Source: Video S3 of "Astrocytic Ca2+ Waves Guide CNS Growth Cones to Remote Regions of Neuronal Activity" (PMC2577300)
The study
The authors grow dissociated newborn rat hippocampal cells, neurons together with a confluent layer of astrocytes, on silicon wafers. They trigger action potentials in chosen regions with light plus a brief voltage pulse, and test whether and how axonal growth cones respond to activity some distance away.

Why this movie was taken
It is a drug check. The culture was treated with carbenoxolone (50 µM), a gap-junction blocker, and its spontaneous activity was filmed; the caption mentions no stimulation. Cells are loaded with Fluo-4 AM, a calcium indicator that brightens when intracellular calcium rises. Single greyscale panel, no labels, clock or scale bar. It covers about 2 min; the methods give calcium video capture as 7 frames per second, and playback is 30 fps. Many frames in the file are duplicates. Magnification is not stated for this movie. No label distinguishes neurons from astrocytes.

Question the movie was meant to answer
With gap junctions blocked, what spontaneous calcium changes occur in the culture, where, and how are they distributed across cells over time?

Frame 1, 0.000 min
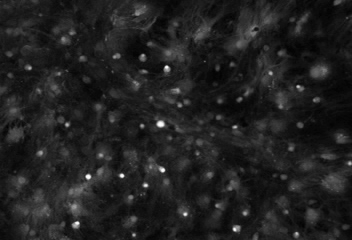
This culture couples two calcium-signalling systems: hippocampal neurons lying on a confluent astrocyte sheet. The small, compact, well-defined bodies are probably neuronal somata, and the broad, hazy bodies with fibrous, streaming texture are probably astrocytes beneath them, though only shape supports this because Fluo-4 loads both. In other hippocampal cultures, neuronal spikes admit calcium through voltage-gated channels within milliseconds, and synapses synchronise these transients across many cells. Astrocytes instead release calcium from internal stores over seconds, and waves spread between them by IP3 passing through connexin gap junctions and by released ATP acting on neighbours' receptors.

Carbenoxolone should close the gap-junction route, while leaving ATP signalling and chemical synapses potentially available; it also has known off-target effects, including on hemichannels and synaptic currents. The film therefore asks which spontaneous calcium signals survive, and whether they stay within single cells or still spread.

At this moment, most of the sheet is dim, with scattered bright somata and no continuous front of raised calcium across neighbouring cells. The brightest round cells could be firing, holding high resting calcium because they are unhealthy, or simply thicker and more heavily loaded with dye. One frame cannot separate these; only change over time will show activity.

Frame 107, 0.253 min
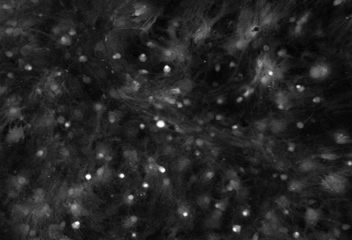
Under carbenoxolone, calcium still rises spontaneously, in several separate local sites. Right of centre, an elongated bright cell climbs first, from about 5 to 12 s. The broad, fibrous territory beside it follows: its signal appears around a compact bright cell at about 10-11 s, radiates outward through the processes, and peaks near 15 s. Rises lasting several seconds in broad, fibrous cells fit IP3-driven release from internal stores better than single spikes.

Left of centre, compact bodies at the patch's inner end brighten from about 4 s, and the streaming processes leading away from the centre only at about 10-15 s. Both stepwise orders suggest local spread, within one cell's arbor or to a neighbour, perhaps by released ATP or residual coupling; independent onsets could look the same. Unchanged cells separate the two patches. A third territory at the upper-left corner rises between about 5 and 12 s, while a lower-left patch peaks near 5 s and then clears.

Some compact cells, possibly neurons, also respond. One at lower left-centre gives a rise at about 9-14 s; one beside the brightest soma near the centre steps up abruptly at about 9 and 13 s without decaying between steps, as repeated calcium entry with slow clearance would produce. Most of the brightest round somata stay steady, favouring heavy dye loading or high resting calcium over firing.

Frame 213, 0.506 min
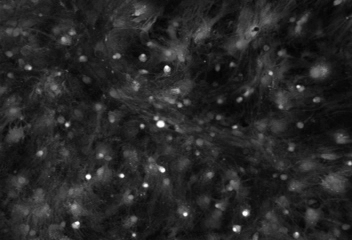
The astrocyte territory right of centre now clears its calcium. Its fibrous processes and hazy body fade together, losing more than half their rise within about 5 s, and are close to baseline by about 25 s. The elongated cell beside it declines more slowly and less completely. Rise and recovery together take over ten seconds, which fits release from internal stores followed by pumping back into the ER (SERCA) and out across the membrane better than one action potential. This signal reaches no dim neighbour.

The left-of-centre patch behaves differently. As its first compact bodies and processes fade, a hazy body at the far end of the streaming processes brightens, at about 22-26 s. The signal has therefore travelled along the whole patch in about 20 s, the clearest local spread so far. It may have stayed within one elongated astrocyte or passed to a second one through ATP or residual coupling; cell borders are not visible.

Other sites switch on separately. A compact cell at lower right of centre, probably a neuron, climbs from about 13 to 28 s and stays raised. A hazy patch at upper left rises sharply at about 26 s and soon begins to fade, and a small body beside the fibrous cell at upper centre brightens at about 25-30 s. The compact cell beside the brightest soma steps up again at about 19 s. The distances between these sites favour independent triggers, though ATP signalling remains possible.

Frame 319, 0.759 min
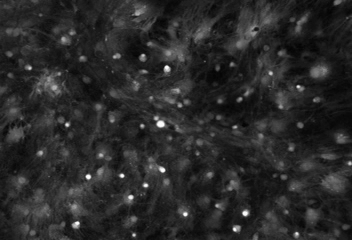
Two separate cell groups raise calcium, with different time courses. The compact round cell in the lower left-centre, probably a neuron, recovered from its rise at 9-14 s by about 28 s; it now brightens again, more strongly, from about 30 to 36 s, and holds a plateau to the end of the interval (about 45 s). A single spike would decay much sooner, so this suggests sustained firing with continuing calcium entry, prolonged store release, or failing clearance in a stressed cell. Apart from some hazy signal at its side, its neighbours stay steady. The compact cell at lower right of centre also stays raised.

From about 35 s, a fibrous astrocyte territory at upper left brightens, first in the processes on the side away from the centre of the culture. Its compact central body rises more slowly and is still accelerating at 45 s. This fits IP3-driven store release that starts in one part of an arbor and has yet to fill the rest, although several overlapping cells could contribute. The cells around the territory have not followed.

A small hazy cell at the lower-right edge adds a rise from about 41 s. The small upper-centre body keeps most of its rise, declining only slowly and without a visible wave. The new sites are far apart, with unchanged cells between them, which favours independent triggers.

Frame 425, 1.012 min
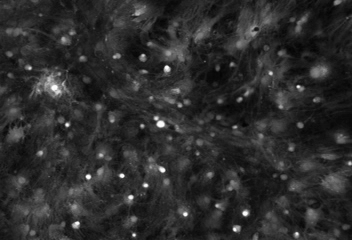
The upper-left astrocyte's calcium signal grows to its peak, yet stays within its own territory. Its outer processes lead; the compact central body then climbs steeply to about 54 s, and the thin branches on the side facing the centre of the culture become distinct only at about 50-55 s. The signal thus takes some 15-20 s to fill the arbor. This fits store release regenerating from one region to the next, as IP3 and calcium sensitise IP3 receptors, although a second overlapping cell could supply the late branches. The central body could be the astrocyte's thick soma or a neuron lying on it. From about 55 s the arbor levels off and dims slightly, and no immediate neighbour joins.

A cluster of cells at lower right behaves less privately. The small cell at the edge is already raised; a hazy spot farther in rises at about 48-51 s, the hazy body beside it weakly at about 49-52 s, and another body between them and the edge at about 51-54 s. Apart from the edge cell, which fades more slowly, each falls again within about ten seconds. Onsets so close in time and place suggest local recruitment by released ATP or residual coupling, but their order does not follow a straight line, so a shared input is also possible.

The elongated cell right of centre also rises alone at about 46-52 s, this time without its neighbouring arbor.

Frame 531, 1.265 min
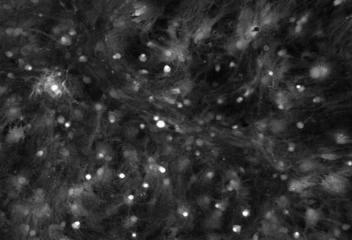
The lower-right cells release calcium again, now more strongly. After the brief transients there at about 48-54 s, a slight rise begins near 69 s and the streaming processes facing the large fibrous cell climb steeply at about 71-73 s. The hazy body at their other end follows only at about 75-76 s. A lag of about 4 s along the territory fits regenerative store release travelling through it, within one cell or between two overlapping ones. The earlier, weaker transients suggest that these cells were already close to the threshold for release.

The adjoining fibrous cell was already moderately bright and has barely changed, although the active processes reach its edge. So far the signal has not crossed that boundary.

A compact round cell at left, below the upper-left astrocyte, brightens at about 75 s within half a second and at once starts to decay. This is the time course expected of a short spike burst in a neuron, unlike the slow rises elsewhere, and its bright neighbour does not join.

The lower-left patch that cleared at the start of the film rises again from about 63 s, so its stores have refilled. The upper-left astrocyte stays close to its peak throughout: sustained release or store-operated calcium entry probably balances removal.

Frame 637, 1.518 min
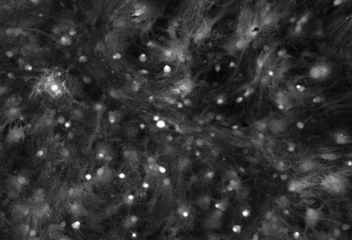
The lower-right signal now reaches neighbouring cells. The hazy body is bright by about 79 s, a compact cell beside it gives a short transient at about 75-80 s, and the large adjoining fibrous cell, quiet until then, rises from about 78 s and most steeply at 84-90 s. That is some 13-15 s after the processes touching its edge became active. Slow passage by released ATP or residual coupling would explain this delay; a separate trigger is possible.

In a hazy central cell, probably an astrocyte, calcium rises within about 2 s (by 78-79 s) from the end farther from the upper-centre territory, spreads toward that territory by about 80-85 s, and peaks near 86 s. Fibrous processes at upper centre also brighten modestly.

Right of centre, a long process running up from the elongated cell brightens more slowly, from about 81 s and faster after 84 s, most strongly at its far end. The elongated cell itself barely changes, so it is not an obvious source. This territory was active at 10-15 s, so its stores have recovered enough for another release. A compact round cell between the two sites also climbs, mostly after 87 s. Released ATP or synaptic input could link these onsets, but no continuous front crosses the sheet between them.

The lower-left patch peaks near 77-78 s and clears again, about 70 s after its first peak. The upper-left astrocyte stays raised.

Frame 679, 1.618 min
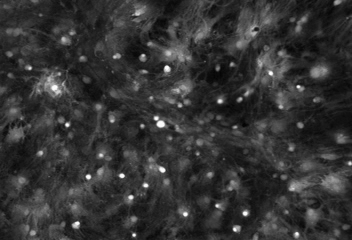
Calcium now spreads beyond the far end of the long process right of centre, into the fibrous territory next to it. The process is already raised at 91 s. Fine branches on the side away from it brighten gradually from about 91 s, half-way up by 94 s, and by 97 s they radiate around a compact bright cell, while the process itself climbs little further. A spread over several seconds fits regenerative store release moving through an astrocyte's arbor, much as at upper left.

The elongated cell begins to climb only from about 94 s, after the arbor. In the first episode it led and the arbor followed, so neither is a fixed source. Overlapping neighbours that trigger each other, by released ATP or residual coupling, could give either order; without visible cell borders, a shared arbor or coincidence cannot be excluded.

A similar shift occurs farther in: the central cell is losing calcium from its peak near 86 s, while a compact body in the upper-centre fibrous territory, on the side its signal spread toward, brightens from about 93 s. This may be slow local transfer, or a separate onset.

The upper-left and lower-right cells stay raised, so calcium is high in several territories at once without a front connecting them.

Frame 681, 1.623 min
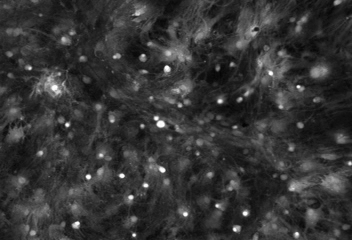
Calcium does not visibly change in any cell over this interval of about 0.3 s, roughly two camera frames. The astrocyte arbor right of centre keeps the raised calcium it had at 97 s, in both the long process and the fine branches around the compact bright cell, and its signal extends no further. The upper-left and lower-right cells also stay raised, and the central cell's slow decline is too small to resolve in so short a step.

This stillness fits the slow kinetics already seen in these territories, where calcium fills and clears over seconds, so the interval cannot show whether the newest signal has stopped at a cell border or is still advancing.

The interval is more informative about neurons. In other cultures, a spike burst raises somatic calcium within tens to hundreds of milliseconds, as one compact cell at left appeared to do at about 75 s. No compact body jumps in that way here, so no synchronised network burst begins in this window. Single spikes could still be too small to detect.

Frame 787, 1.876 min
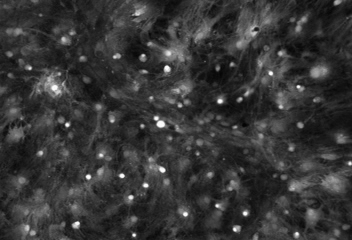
The signal right of centre passes on to the elongated cell as the arbor clears. The fine branches peak at about 98-100 s and then fade gradually, while the elongated cell keeps climbing, peaks at about 102-103 s, and then falls. The stretch of process nearer this cell therefore stays distinct for longer. The whole sequence, from process to fine branches to elongated cell, takes about 15-20 s. Slow local transfer, by ATP or residual coupling, or spread through one large overlapping arbor would explain it; no territory farther out visibly joins.

The upper-centre compact body peaks at about 99 s and recovers by about 112 s, and the fibrous processes around it reach their highest level near 103 s. The central cell has lost about half its rise by 107 s before levelling off, so these two neighbouring territories are out of step.

A compact cell near the lower-left edge raises calcium from about 99 s, mostly at 101-105 s, and peaks near 107 s. If it is a neuron, sustained firing or slow clearance would explain this better than a single spike. Its immediate neighbour was already high after a gradual rise. A small body at left of centre gives one pulse, rising at about 101-105 s and over by about 110 s.

The upper-left astrocyte still holds its long plateau and the lower-right body rises a second time near 100 s, so activity and recovery are not synchronised across the sheet.

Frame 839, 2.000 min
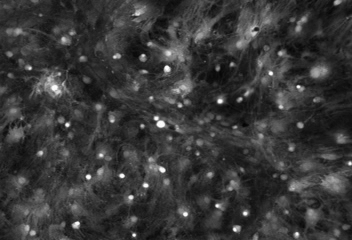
The cells right of centre continue to clear calcium slowly. The elongated cell falls steadily from its late peak, the long process and fine branches fade a little further by 120 s, and no territory farther out takes up the signal. A tail of ten seconds or more fits gradual pumping back into stores and out of the cell.

The hazy central cell, probably an astrocyte, refills: from its low point near 107 s it climbs slowly at first and then faster from about 114 s, regaining most of its earlier peak by the end. A second release about half a minute after the first suggests oscillating store release. The large lower-right fibrous cell also turns upward from about 110 s. The compact lower-left cell that rose near 102 s dims from its peak, so it is starting to recover. The upper-left astrocyte remains raised.

Over the whole film, spontaneous calcium signals persist under carbenoxolone as scattered, mostly slow events. Many stay in one territory; a few spread over 15-25 s to adjoining ones, but no wave crosses the sheet and no synchronous burst is visible. The entire culture also brightens smoothly, its mean signal rising by about two-thirds in two minutes. Slowly rising resting calcium could do this, but the darkest gaps brighten too, so dye or illumination effects are as likely. The confinement is consistent with blocked coupling, but this movie has no untreated comparison to show what the drug removed.

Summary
Hippocampal neurons lie on a confluent astrocyte sheet. Neurons should admit calcium when they spike, while astrocytes release it from stores over seconds and can relay signals through gap junctions or released ATP. Under carbenoxolone, calcium still rose spontaneously, mainly in separate territories that look astrocytic. Right of centre an elongated cell and then a fibrous arbor rose at 5-15 s and the arbor cleared by about 25 s; a left-of-centre patch filled from one end to the other over about 20 s. The upper-left astrocyte filled from about 35 to 55 s and held its signal to the end. A lower-right cluster flickered at 42-54 s, fired strongly from 71 s and reached its large neighbour at 84-90 s. A central cell rose at 76-79 s, fell by half and rose again. The right-hand arbor fired again from 81 s, with the elongated cell now following. Several compact, probably neuronal cells rose and stayed raised, and one at left gave a fast transient at 75 s. Store release balanced or outweighed by clearance probably explains the slow time courses.

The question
The movie answers this partly. It clearly shows scattered, asynchronous, mostly slow calcium rises, many confined to one territory, with no sheet-wide wave or visible synchronous burst. Frames at 0.759 and 1.265 min show the upper-left arbor, and then the lower-right territory, raised beside largely unchanged cells. Confinement is not complete: the left patch, the lower-right cluster and the right-hand pair show ordered local spread over 15-25 s, possibly across cell borders. In a field of the same culture filmed about 10 min after washout (Video S4), signals pass through successive territories, and about three times as much of the field is rising at any time. That supports a reversible drug effect, but it is a different field with no pre-drug film. It does not identify gap junctions as the target: in cultured astrocytes carbenoxolone strongly shrank evoked waves [PMC5640625], but in endothelium it also inhibited IP3-evoked release [PMC9328419]. Unmarked borders and cell types leave open which cells signalled.

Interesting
1. Recovery differs greatly: the first right-hand arbor cleared within seconds, yet the upper-left astrocyte stayed raised for over a minute. Sustained store-operated entry or impaired clearance could explain this; carbenoxolone can depolarise mitochondria [PMC9328419]. I am confident of the difference, not the cause. Remove external calcium or block Orai channels during a plateau, and film a vehicle control.

2. Compact cells showed two kinds of signal: long plateaus, as at lower left-centre, and a rise within half a second that began to decay at once, at 75 s. The fast one is probably a spike burst; the plateaus could be sustained firing, store release or injury. Slow store-driven rises also occur in putative neurons in striatal slices [PMC3893197], so slowness alone does not identify an astrocyte. Add tetrodotoxin, label neurons and astrocytes, stain for cell death, and vary the light dose.

3. The elongated cell and the right-hand arbor were active together twice, in opposite order, and the elongated cell once rose alone. Two neighbours that can trigger each other, through ATP or residual coupling, would do this, but chance or one shared arbor remains possible. Test onset lags against randomised times in many films, then block P2 receptors.

